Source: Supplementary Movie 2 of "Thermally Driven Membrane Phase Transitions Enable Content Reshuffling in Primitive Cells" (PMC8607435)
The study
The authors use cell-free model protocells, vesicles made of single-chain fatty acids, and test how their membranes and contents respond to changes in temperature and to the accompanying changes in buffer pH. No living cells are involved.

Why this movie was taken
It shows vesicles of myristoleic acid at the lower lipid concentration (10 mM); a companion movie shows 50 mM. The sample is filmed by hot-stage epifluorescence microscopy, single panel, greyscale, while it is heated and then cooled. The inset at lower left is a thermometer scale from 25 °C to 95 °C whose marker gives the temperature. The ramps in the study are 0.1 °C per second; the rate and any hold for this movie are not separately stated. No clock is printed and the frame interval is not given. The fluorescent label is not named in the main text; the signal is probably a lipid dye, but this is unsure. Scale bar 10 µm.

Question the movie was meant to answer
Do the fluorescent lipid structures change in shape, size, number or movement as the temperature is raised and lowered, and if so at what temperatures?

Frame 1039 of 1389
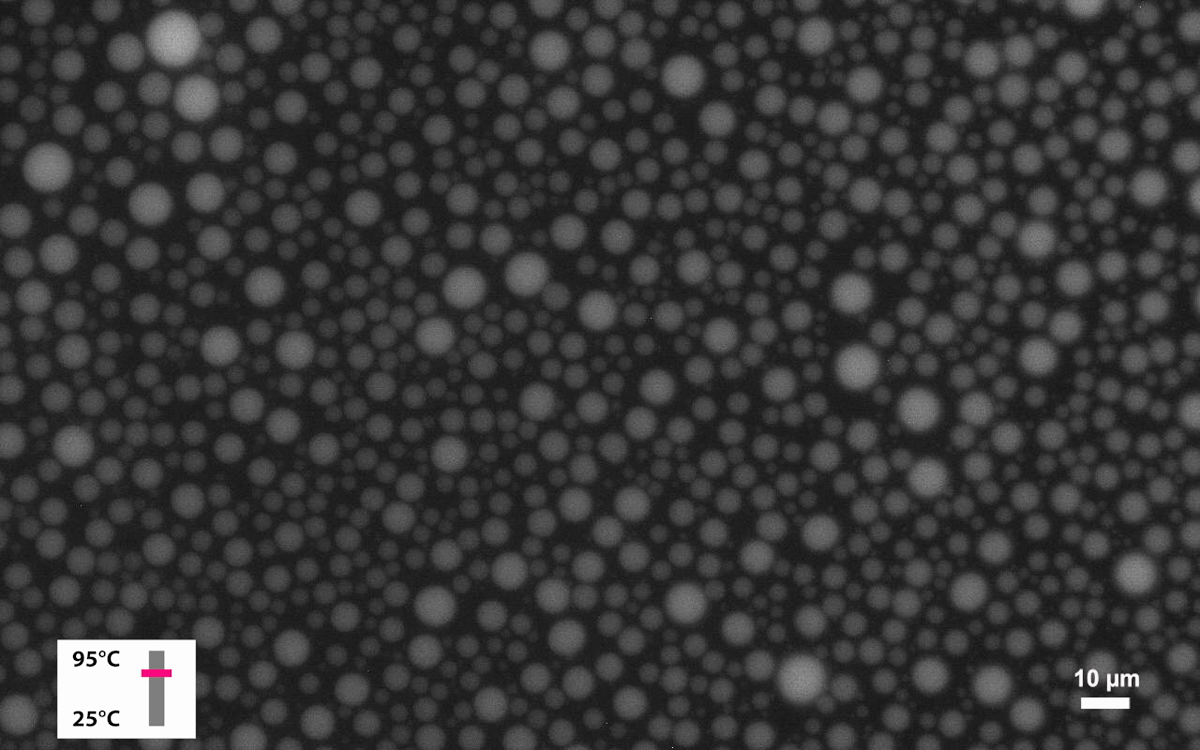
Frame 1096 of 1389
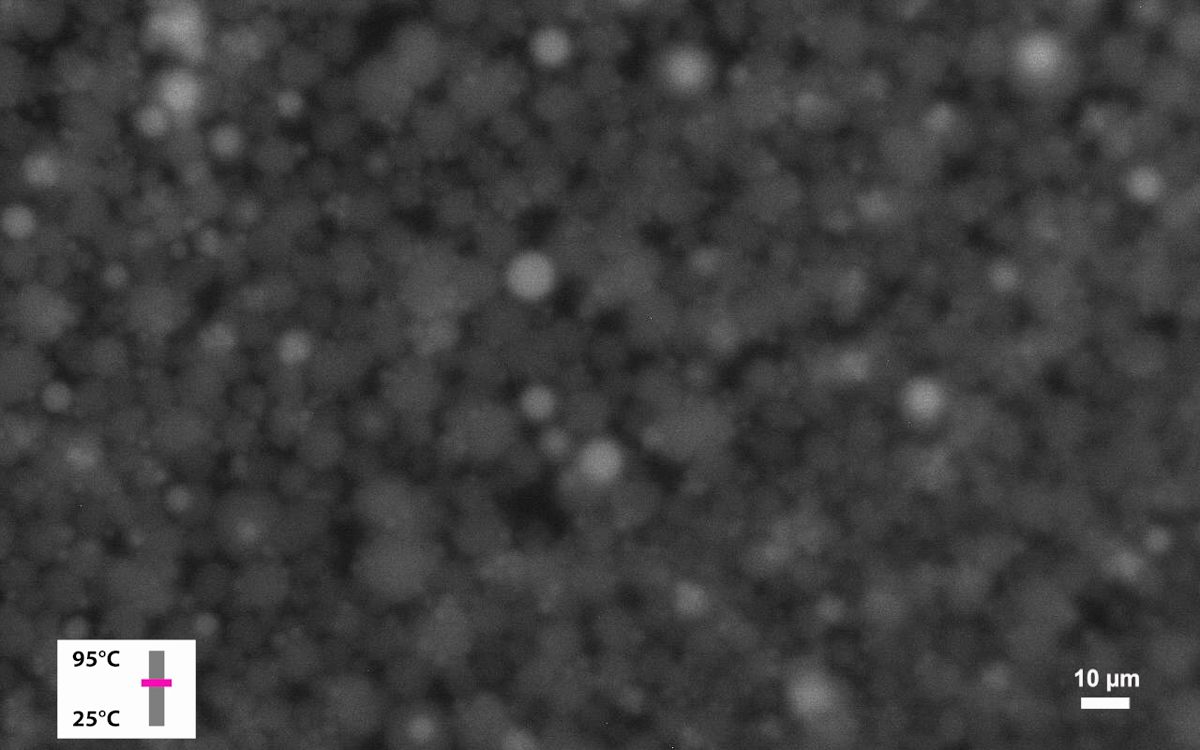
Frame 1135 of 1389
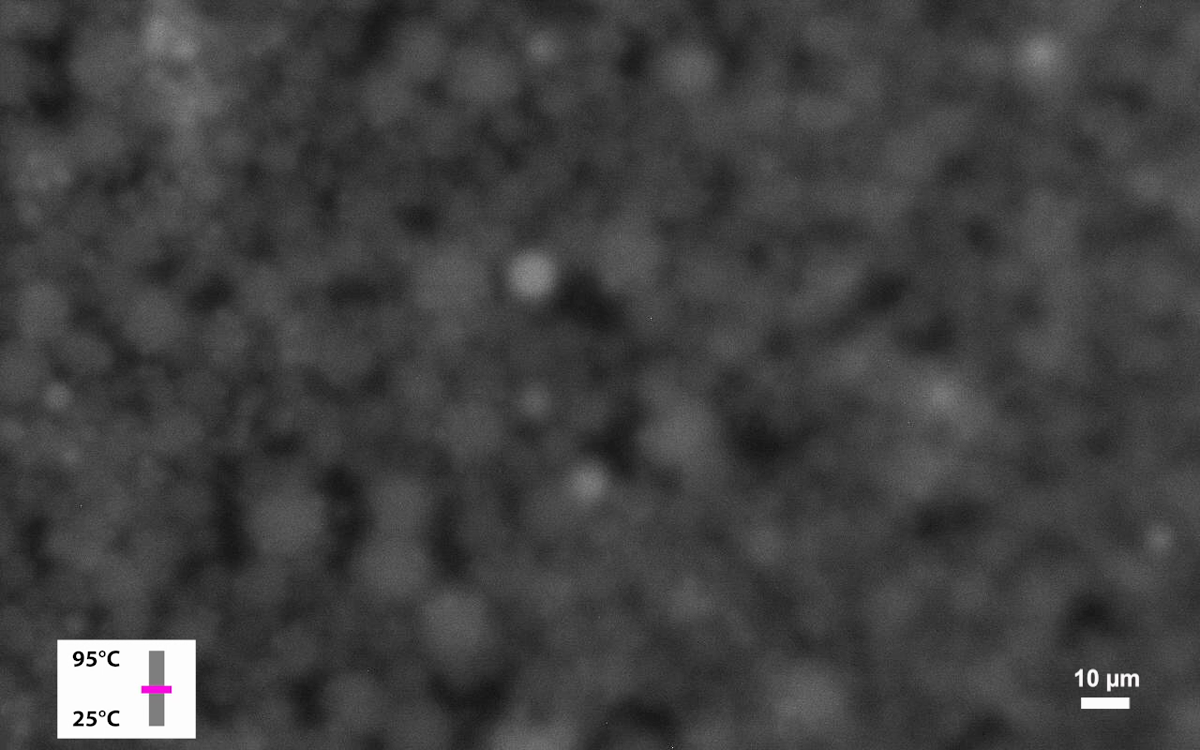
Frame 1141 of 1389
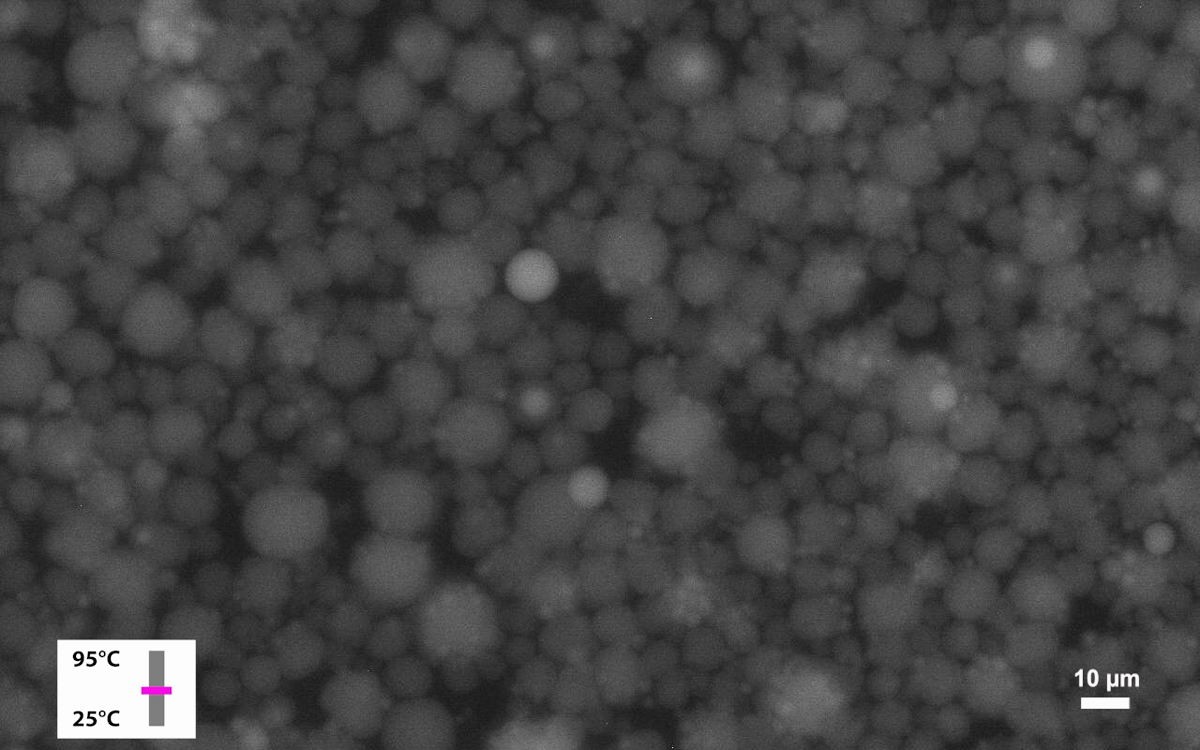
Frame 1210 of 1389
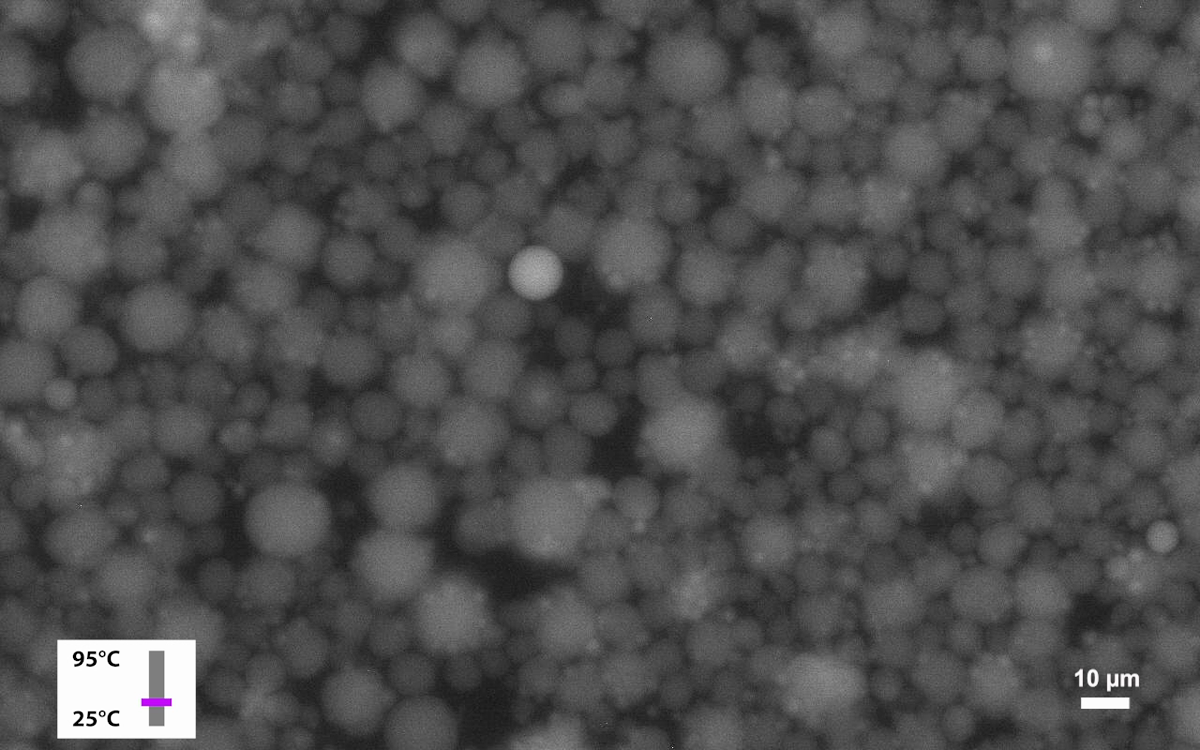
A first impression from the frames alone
Neighbouring, similar-sized droplets take opposite fates at 69-67 °C. At frame 1070 two similar compact droplets, each roughly 9-10 µm, sit side by side near the centre. By frames 1096-1109 one is still a bright sphere of the same size, while at the other's place lies a broad, dim disc of roughly 16-17 µm. If the disc is the same body, its volume rose several-fold while its neighbour did nothing at the same temperature, pH and history. This points to all-or-none conversion of each droplet, as expected when nucleation limits the change, or to hidden differences in composition. Persistent bright spheres near the centre also border dark gaps, perhaps because they failed to swell.

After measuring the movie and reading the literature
A few droplets lag, and hold less dye
On cooling, most of the fatty acid oil droplets in one film turned into dimmer, larger bodies between about 68 and 63 °C while about ten stayed partly or wholly bright oil, and nine of those ten had below-median dye density beforehand, a link that weakened but mostly held when re-tested and whose cause is unknown.

The decisive test, cooling the same field repeatedly with a second dye, cannot be run here, and the dose-response test I could run came out weak. With that stated, this is what the movie shows.

At about 70 °C the field is a carpet of bright oil spheres. Near 68 °C larger, dim bodies appear beside and around them and the bright material dwindles: cores remain in 166 of 167 tracked droplets at 68.2 °C, 55 at 65.0 °C and 40 at 62.9 °C. The first reader's pair is real. The left droplet (8.1 µm) loses its core between frames 1078 and 1099, while the right (about 10 µm) stays bright. But the 16 µm disc is partly a merger: two lobes fuse, and it holds 2.1 times the left droplet's light relative to the survivor.

Conversion is generally not all-or-none. In all three other late droplets tracked, a bright core shrinks slowly beside or inside a dim body, over 13-19 °C. Among 122 ordinary converters, larger droplets finish later (rho +0.48), as gradual consumption predicts and volume-limited nucleation does not. The named survivor is exceptional: a sphere to 25 °C, then faceted, with a bleb.

Are the laggards different beforehand? Nine of ten had below-median dye density before any conversion (p = 1.5e-4), unchanged when local background and crowding are covariates; using a constant background halves the effect (8 of 9, p = 0.003). Blind picking gives no effect at the loosest threshold (50 droplets, p = 0.19), an effect at stricter ones (p 3e-4 to 2e-3), and p up to 0.065 in one of six re-tests. Density correlates with local background (rho -0.45) and barely predicts timing among ordinary droplets (rho -0.15, p = 0.09). One survivor is dye-rich. So the link is seen for a few extreme droplets in one field. That it means composition, and that composition causes the lag, is inference, at about 40%. Chance nucleation remains possible for the extreme survivor.

Contact spread is not supported strongly, and contact in the named pair is not established.

Movie 1 shows uneven budding among neighbours, by eye, but not the dim swelling. The paper reports budding from droplet surfaces. Fig. S14 prints this mixed field without comment, and Fig. S20 already pictures an oil core inside a layered body next to a bright sphere, at 50 mM. Heterogeneous budding is reported in a fuel-driven system (PMC11638963). What remains as new is the time course and a tentative pre-transition marker of the laggards.

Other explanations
1. Chance nucleation in identical droplets (the reader's main idea), about 20% for the laggards. For: S1 remains unconverted for about 40 °C, then facets and blebs. Against: 9 of 10 survivors were below median density beforehand; large droplets did not go first; three other late droplets had started and were limited by slow core loss.
2. Transport-limited growth (water, ions, crowding), about 20%. For: larger droplets later, slow core shrinkage. Against: other 8 µm droplets finish by 1087-1102; S1 borders open dark gaps.
3. Recent coalescence: S1 merged at 1021-1027 and 1045-1051, S2 at 1078-1081. Not tested across the population. About 5%.
4. Spread on contact: neighbours' end times are only slightly more alike than chance (36.9 frames; null 41.1, 95% range 37.4-44.8). A thin darker gap separates S1 from the disc, so contact is not established.
5. Dye-density link as an artefact of background, haze or flattening, about 15%. For: correlation with local background, halving with constant background and p up to 0.065 in one blind variant. Against: eye-picked result survives all six variants (p at most 0.004). The unequal fates themselves are not a focus artefact: the refocus at 1075-1078 is brief and droplets are followed through it.

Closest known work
PMC8607435 (source, opened): Fig. S20 already shows an oil core inside a layered body beside a bright droplet. New here: the time course, the late droplets' temperatures, and the tentative dye-density link.
PMC11638963 (opened by keyword): fuel-driven budding of succinic acid vesicles, called heterogeneous and ascribed to local reactant variation and membrane integrity. Same: uneven budding in an amphiphile oil/vesicle system. Differs: chemical fuel, no cooling, and no pre-transition predictor in the passages read.
PMC6381169 (opened by keyword): single C10E3 vesicles turning into sponge droplets on heating via intermediates. Differs: reverse direction, no laggards or composition link in the passages read.
PMC12059911 (not opened; listing only): supercooling in fatty alcohol emulsions.

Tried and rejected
Disc as one swollen droplet: rejected (lobes fuse, 2.1-fold light excess). All-or-none conversion as a rule: rejected (3 of 3 late droplets besides S1 shrink gradually). Large droplets first: rejected (larger are later). Dye density as a general timer: not supported (rho -0.15, p = 0.09; sign changes with background). Static illumination dip: not supported. My earlier counts of 11 survivors and 8 of 16 in the lowest decile counted two droplets that merged into one and used one background choice; across choices the figure for 9-10 survivors is 3-8 of 16-17. Automatic survivor tracking after 1111, and its p of 3e-9, dropped as unreliable. A first density fit with wrong diameters was replaced. Density of S1's precursors could not be measured.

